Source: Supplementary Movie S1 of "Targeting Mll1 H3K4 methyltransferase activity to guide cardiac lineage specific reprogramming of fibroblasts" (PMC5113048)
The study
The authors transduce mouse fibroblasts with a retrovirus carrying three cardiac transcription factors, Mef2c, Gata4 and Tbx5 (MGT), to turn them into induced cardiomyocyte-like cells (iCMs). They test what MM408, a small molecule that disrupts the binding of WDR5 to the histone methyltransferase Mll1, does to this conversion.

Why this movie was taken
It belongs to the functional tests of MGT-transduced mouse embryonic fibroblasts. It is one of a pair (S1 and S2), apparently with and without MM408. This one is probably the MM408-treated culture, judging by the order of a later pair, but its own caption does not say. The culture is several weeks past transduction (the text mentions 3 and 4 weeks). The view is a single transmitted-light field with no visible fluorescent marker; the orange-brown tint does not report any named label. No clock or scale bar is printed, and the frame interval is not given.

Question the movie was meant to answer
Does anything in this field contract spontaneously, and if so, where, how often and how regularly?

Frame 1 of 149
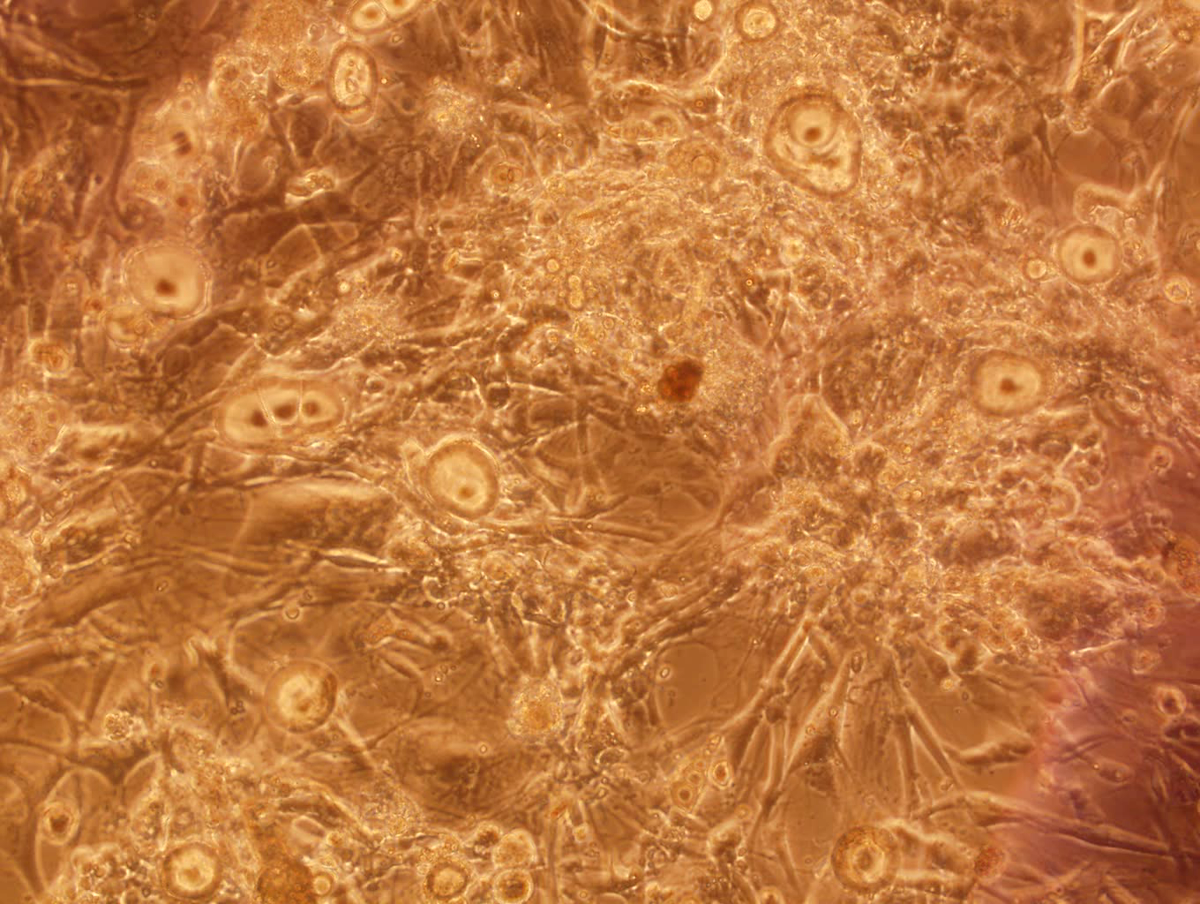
These are mouse embryonic fibroblasts carrying Mef2c, Gata4 and Tbx5, several weeks into a conversion that usually leaves most cells incompletely reprogrammed. In other work, these factors switch on genes for sarcomeres, calcium handling and ion channels. A cell that assembles all three can depolarise spontaneously, release calcium from its sarcoplasmic reticulum and shorten, tugging on attached neighbours and sometimes exciting them through gap junctions. Mll1, helped by WDR5, methylates histone H3K4 at active genes. Blocking that partnership with MM408 might weaken competing, non-cardiac programmes, though this culture is only probably the treated one.

The culture is now dense and mixed. Spindle-shaped, fibroblast-like cells form overlapping strands around thinner, flatter areas, while granular cells pile into thick patches. From the edge of one such patch, long straight processes fan out as if under tension, so a contraction there could be transmitted along them. Scattered large, rounded, refractile bodies with dense inclusions may be vacuolated or degenerating cells; their identity is uncertain. I see no clear striations, but at this magnification that doesn't exclude sarcomeres. A single frame cannot reveal beating: the test is whether local tissue shortens and relaxes repeatedly while its surroundings stay still, unlike drift or slow fibroblast traction.

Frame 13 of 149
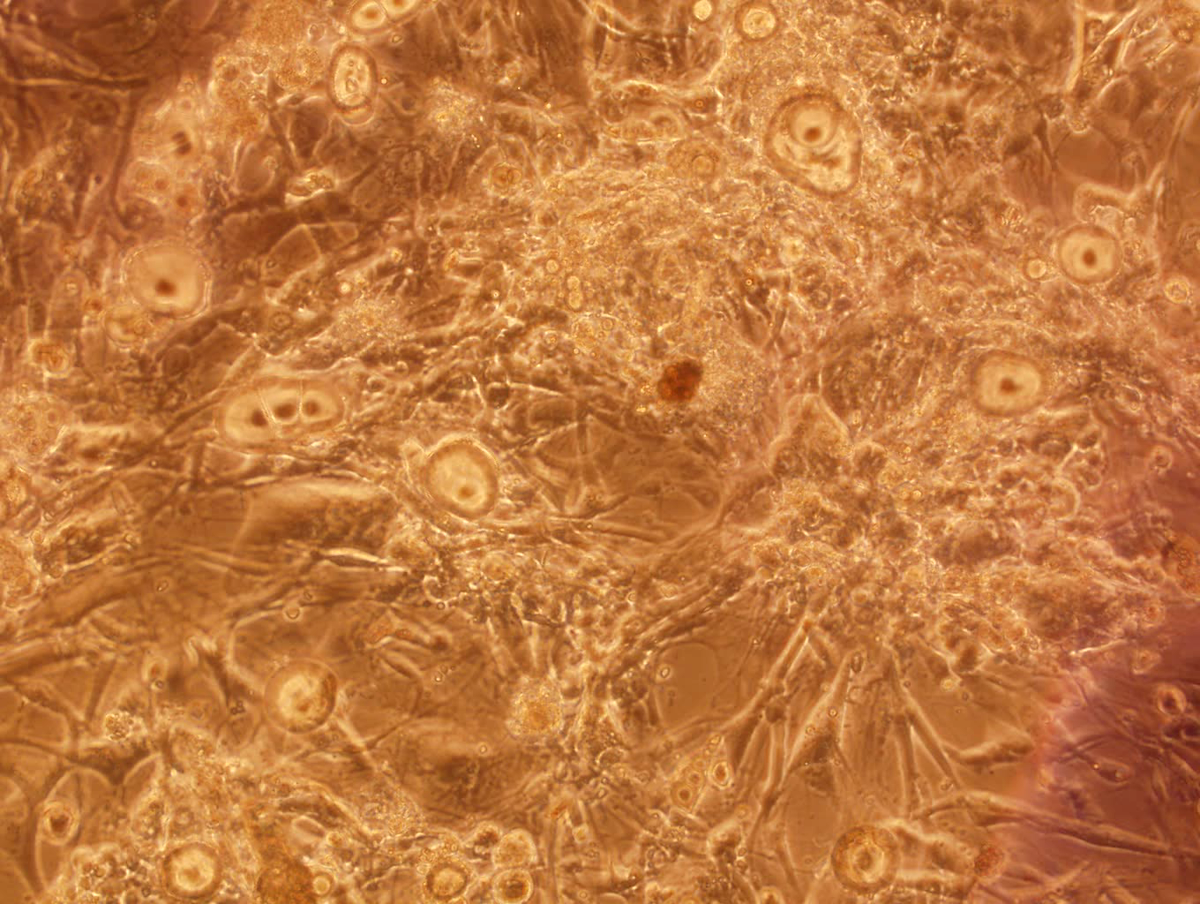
The culture is beating, at more than one place. The thick strand running from the thin central area to the granular patch jerks and recoils: between frames 8 and 9 it shifts by about 5% of a large rounded cell's diameter, and by frame 10 it has sprung back. The thin cells and the pigmented clump move the same way by less, so they are probably being towed.

A second region, the granular sheet between the clump and the elongated body with three inclusions, twitches on its own timing, around frames 3 and 11 to 13. A third, a small granular spot beyond the clump and beside a dark mottled oval of cells, moves out and back around frames 6 and 11. The fan of long processes barely moves, so this is not stage drift. Displacement that reverses within one or two frames, while neighbours stay still, fits spontaneous shortening by sarcomere-bearing iCMs far better than slow fibroblast traction. The fanned patch, which looked mechanically primed, is not the main source.

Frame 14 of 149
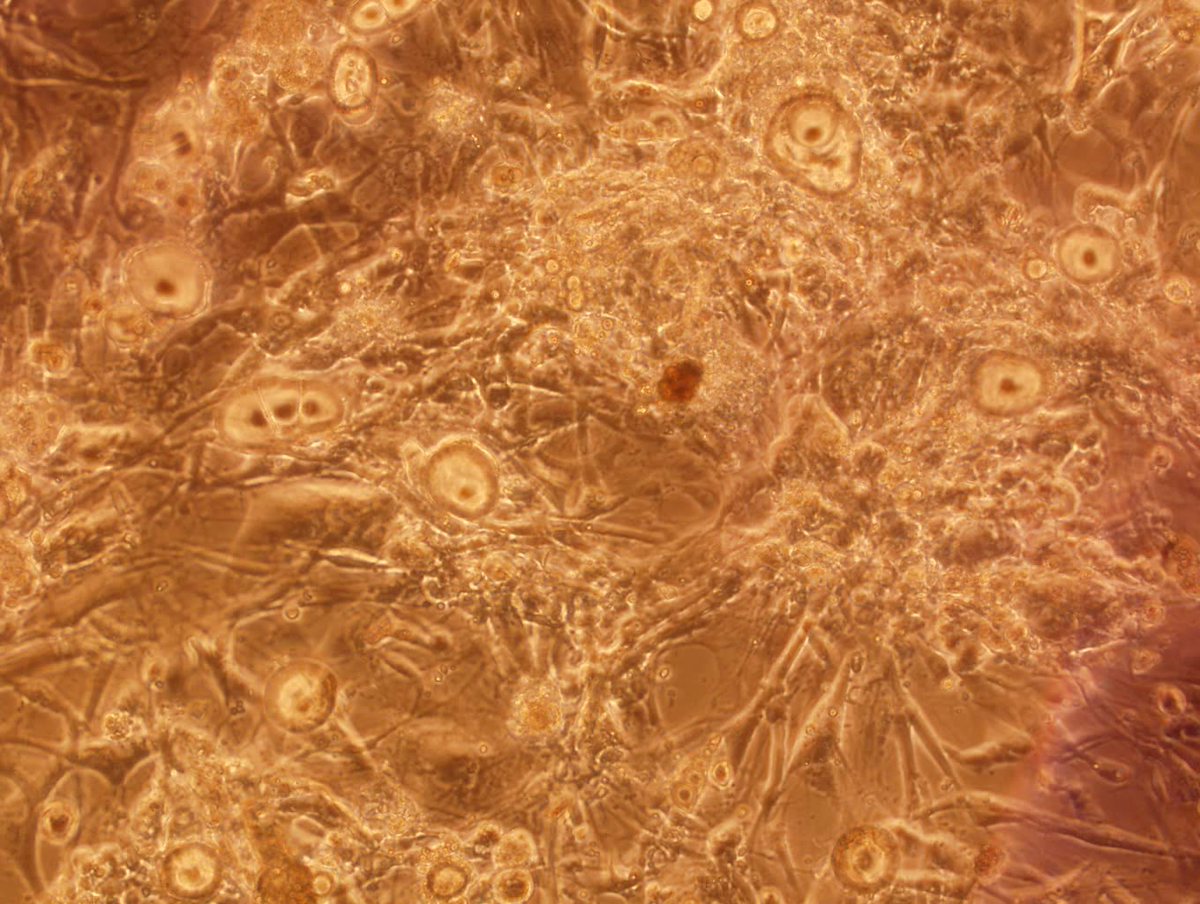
The beating strand is in motion over this single step. It moves by about 2% of a large rounded cell's diameter, the thin cells follow about half as far, and the pigmented clump about a quarter as far. That fall-off with distance is what passive neighbours would show if one contracting group pulled on a soft, attached layer, so the clump acts as a carried marker rather than a source.

The granular sheet on the clump's other side moves too, in a different direction, so the two regions are not being shaken together. The small granular spot beside the mottled oval is still, probably between beats, and the fan of long processes holds its place. One step shows movement but not a full shorten-and-return cycle, so the phase of these beats can't be read from it.

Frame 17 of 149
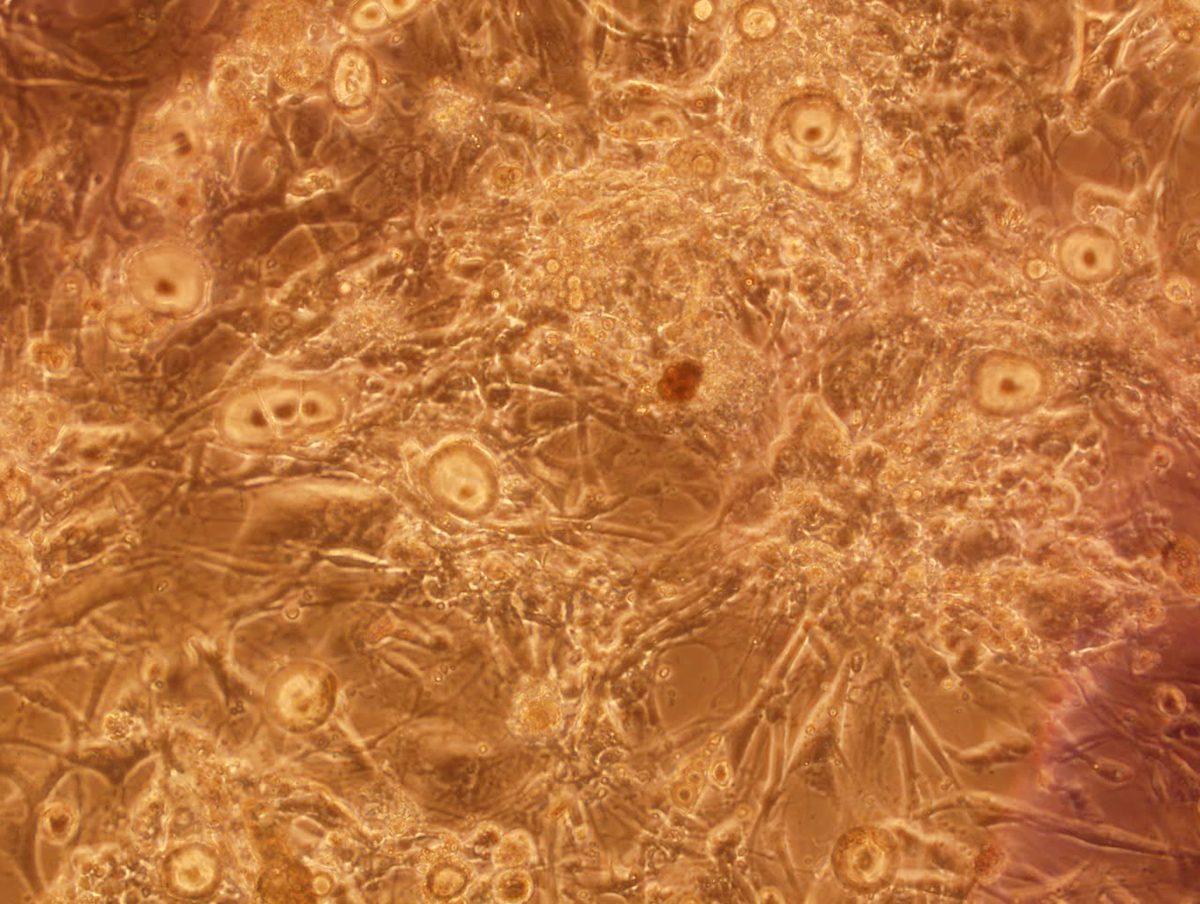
The strand completes another cycle: it springs back between frames 14 and 15, then reverses again by frame 16. The thin cells attached to it move back and forth with it. The small granular spot beside the mottled oval begins its next excursion around frame 16, five to six frames after the last, while the strand has already reversed several times. The two sites therefore run at different rates.

Such independence suggests that each group has its own trigger and that excitation does not pass reliably between them, perhaps because the unconverted cells in between conduct poorly. The granular patch that anchors the fan shows much smaller movement, and its process roots stay put. It may be lightly tugged from its strand side rather than contracting itself.

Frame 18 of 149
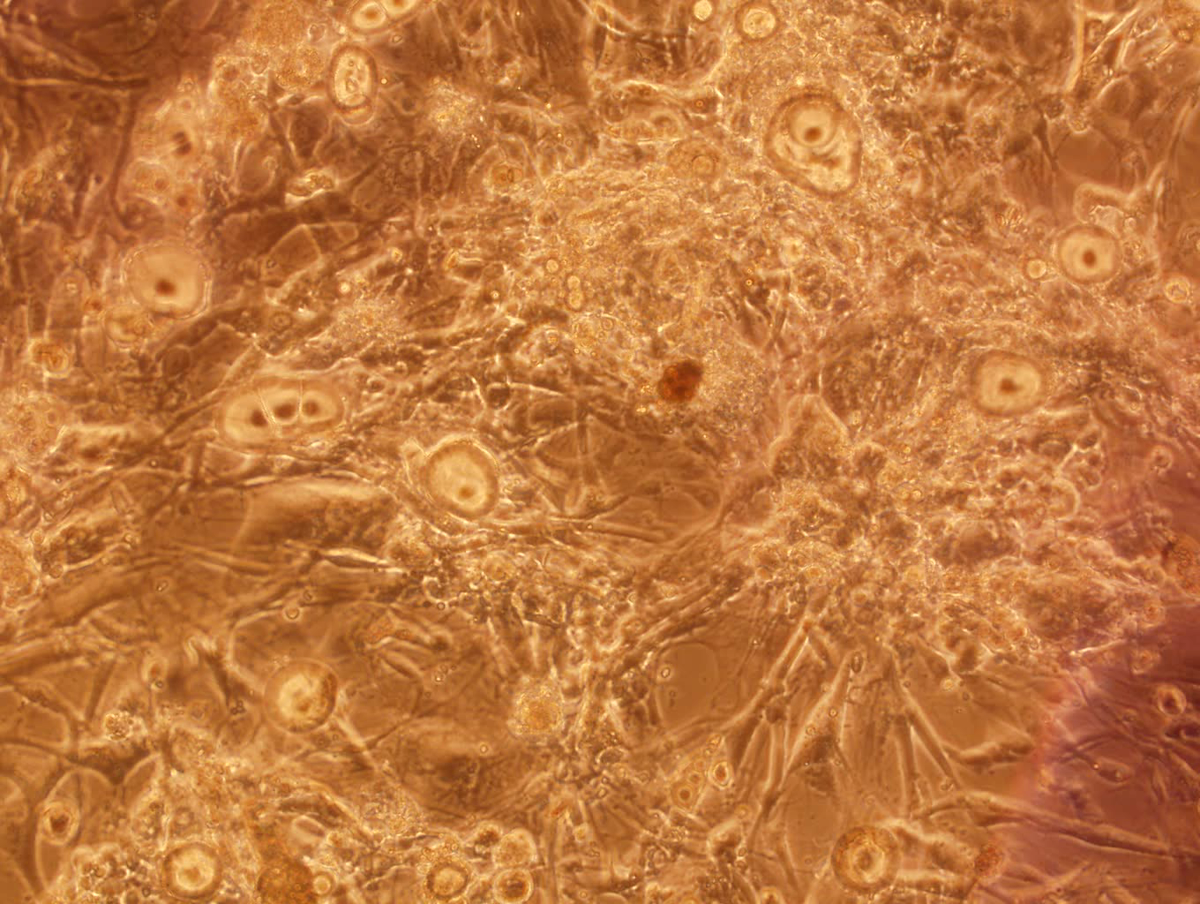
Cells along the strand shorten. Over this single step the middle of the strand and the tapered junction where it meets the granular patch move toward each other, each by about 1 to 1.5% of a large rounded cell's diameter. Opposed movement is stronger evidence for contraction than a shift of one side, because drift or refocusing would not draw two attached points together.

The granular sheet beyond the clump also moves slightly, while the clump, the large rounded cell and the fan of processes nearly hold their places. The pull is thus taken up locally instead of loading the whole layer. With weak sarcomeres, or stiff fibroblasts on all sides, a group of iCMs would be expected to move only its nearest attachments.

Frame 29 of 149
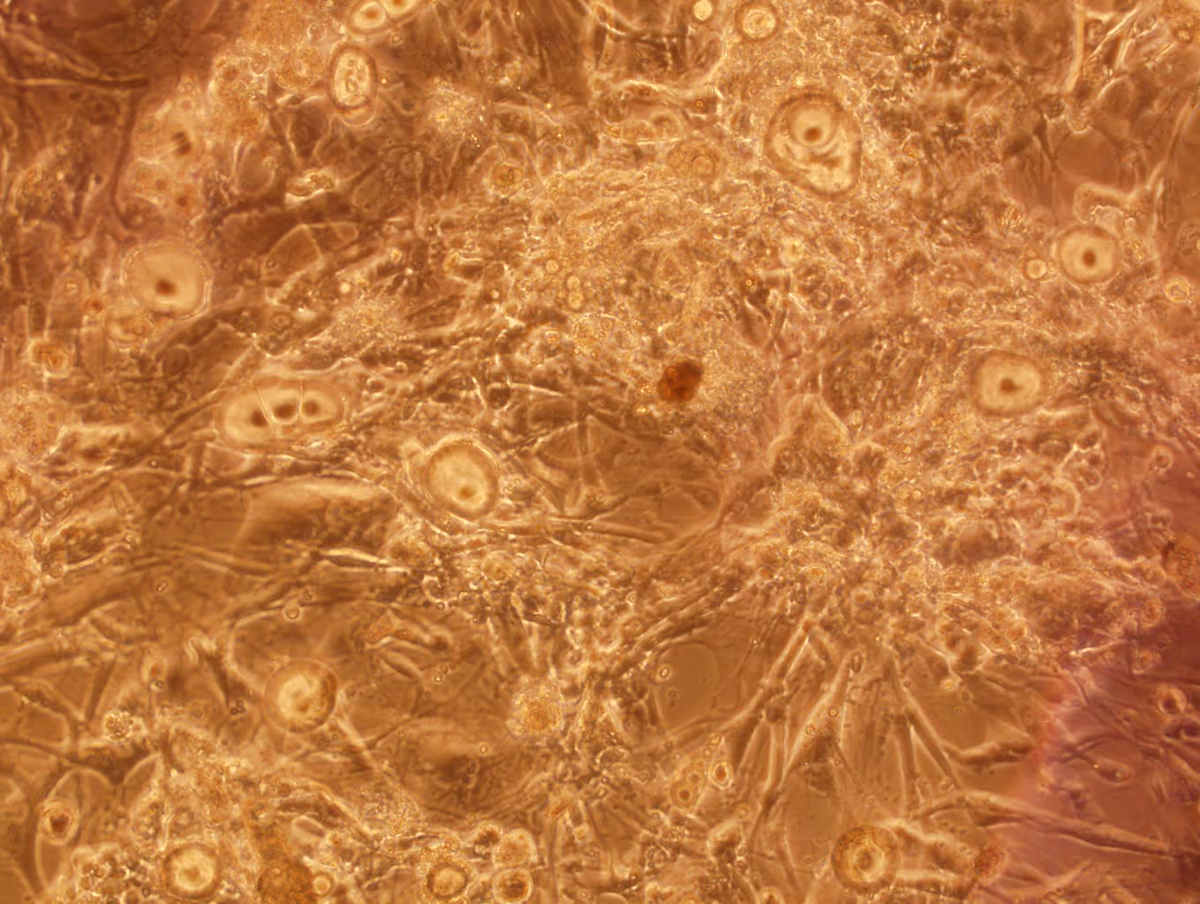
Several groups keep beating. The strand and its junction with the granular patch spring apart again between frames 18 and 19, completing the shortening just seen. The granular sheet beyond the clump gives a clear twitch of its own, moving by about 2 to 3% of a large rounded cell's diameter into frame 26 and recoiling by frame 27, when the strand moves little.

The small spot beside the mottled oval beats around frames 24 and 29, so its interval stays near five to seven frames while the other sites move more often. A stable interval at one small site points to a local pacemaker: cells there probably depolarise spontaneously and trigger their own calcium release. The fan of long processes remains still. Its tension, if any, is steady and apparently isolated from the beating tissue.

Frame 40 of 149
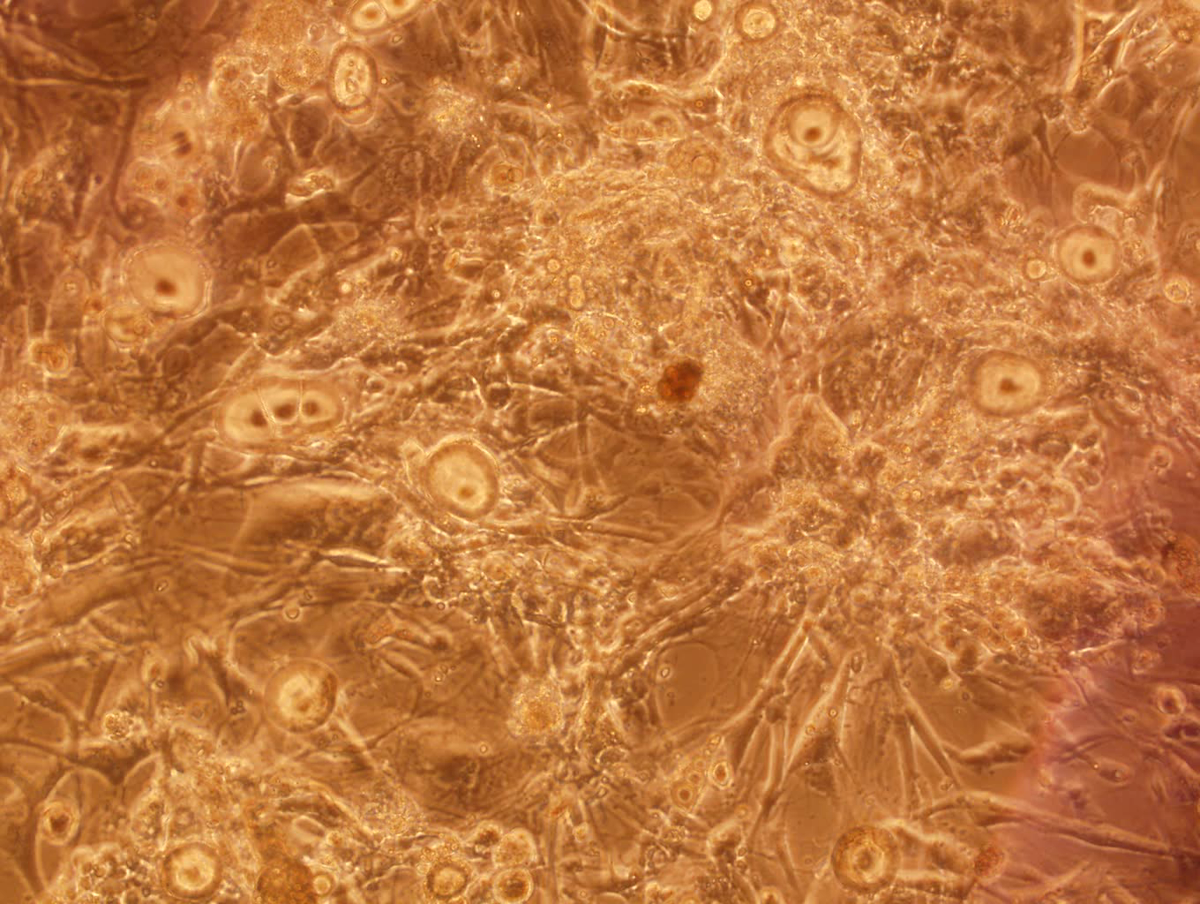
The three regions go on beating out of step. The granular sheet twitches at frame 30 and relaxes by 31, with cells on its two sides drawn in opposing directions. The strand jumps and recoils around frame 36, carrying the thin cells and the clump a little way, and at frame 40 it again draws together with its junction at the granular patch. The small spot beats around frames 29, 34 and 40.

Near frame 40 the spot, strand and part of the sheet move together, but elsewhere in this interval they do not, so the coincidence is probably chance overlap of separate rhythms rather than one shared impulse. In other work, iCMs made with a polycistronic MGT vector express the gap-junction protein connexin 43 as well as sarcomere proteins [PMC5636745]. Any such coupling here does not bring the groups into a common beat.

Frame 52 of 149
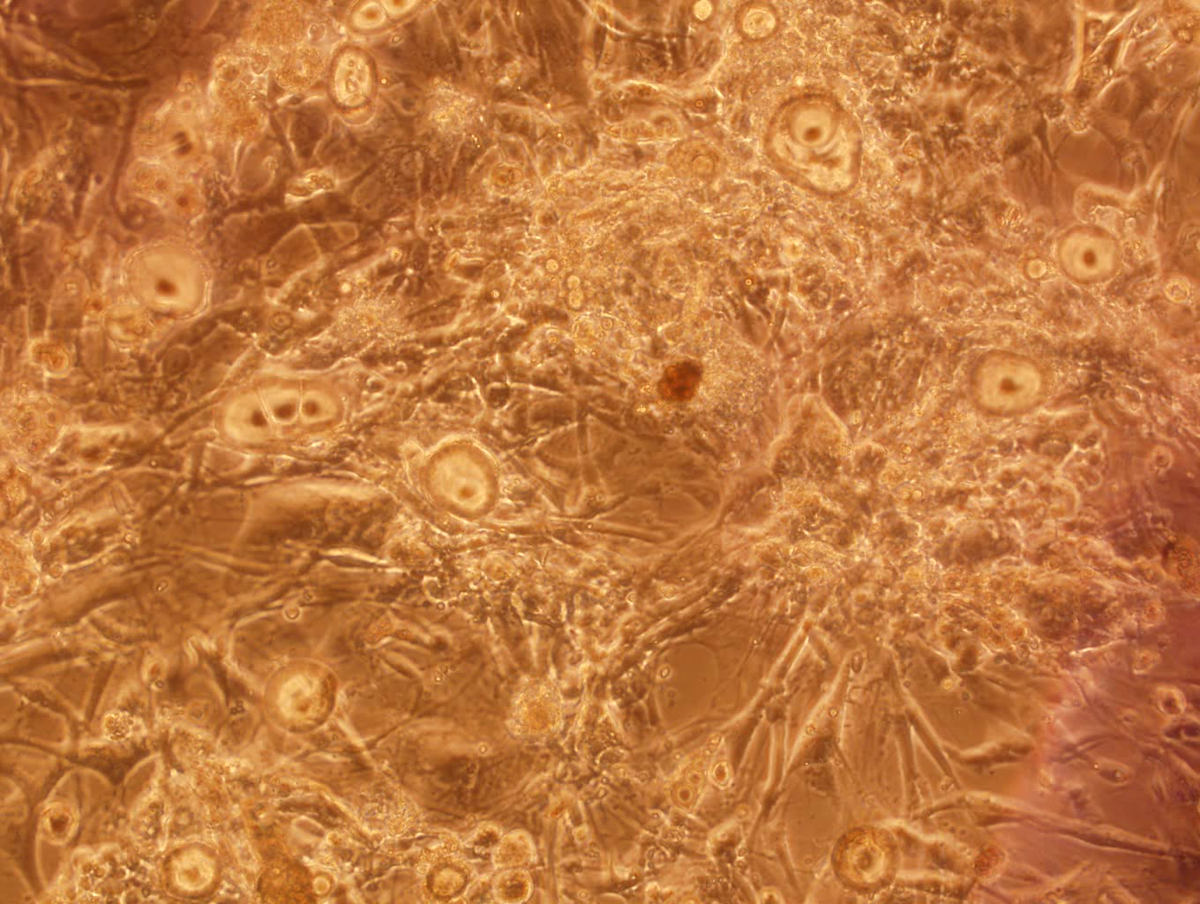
The granular sheet gives one of its clearest beats: into frame 48 its centre and the strands on the side of the three-inclusion body move toward one another, and by frame 49 they have sprung apart. Tissue between them must be shortening, because its two edges converge and part again. The strand near the granular patch relaxes from its last pull at frame 41 and twitches repeatedly afterwards.

The small spot beats around frames 46 and 51, holding its five-to-six-frame spacing about a third of the way through. Each pulse recovers fully, with no creep in the surrounding landmarks, so contraction and relaxation are balanced. That is what repeated calcium release and re-uptake should produce, although calcium isn't imaged here. Beating is established, but without a known frame interval it can't be turned into beats per minute.

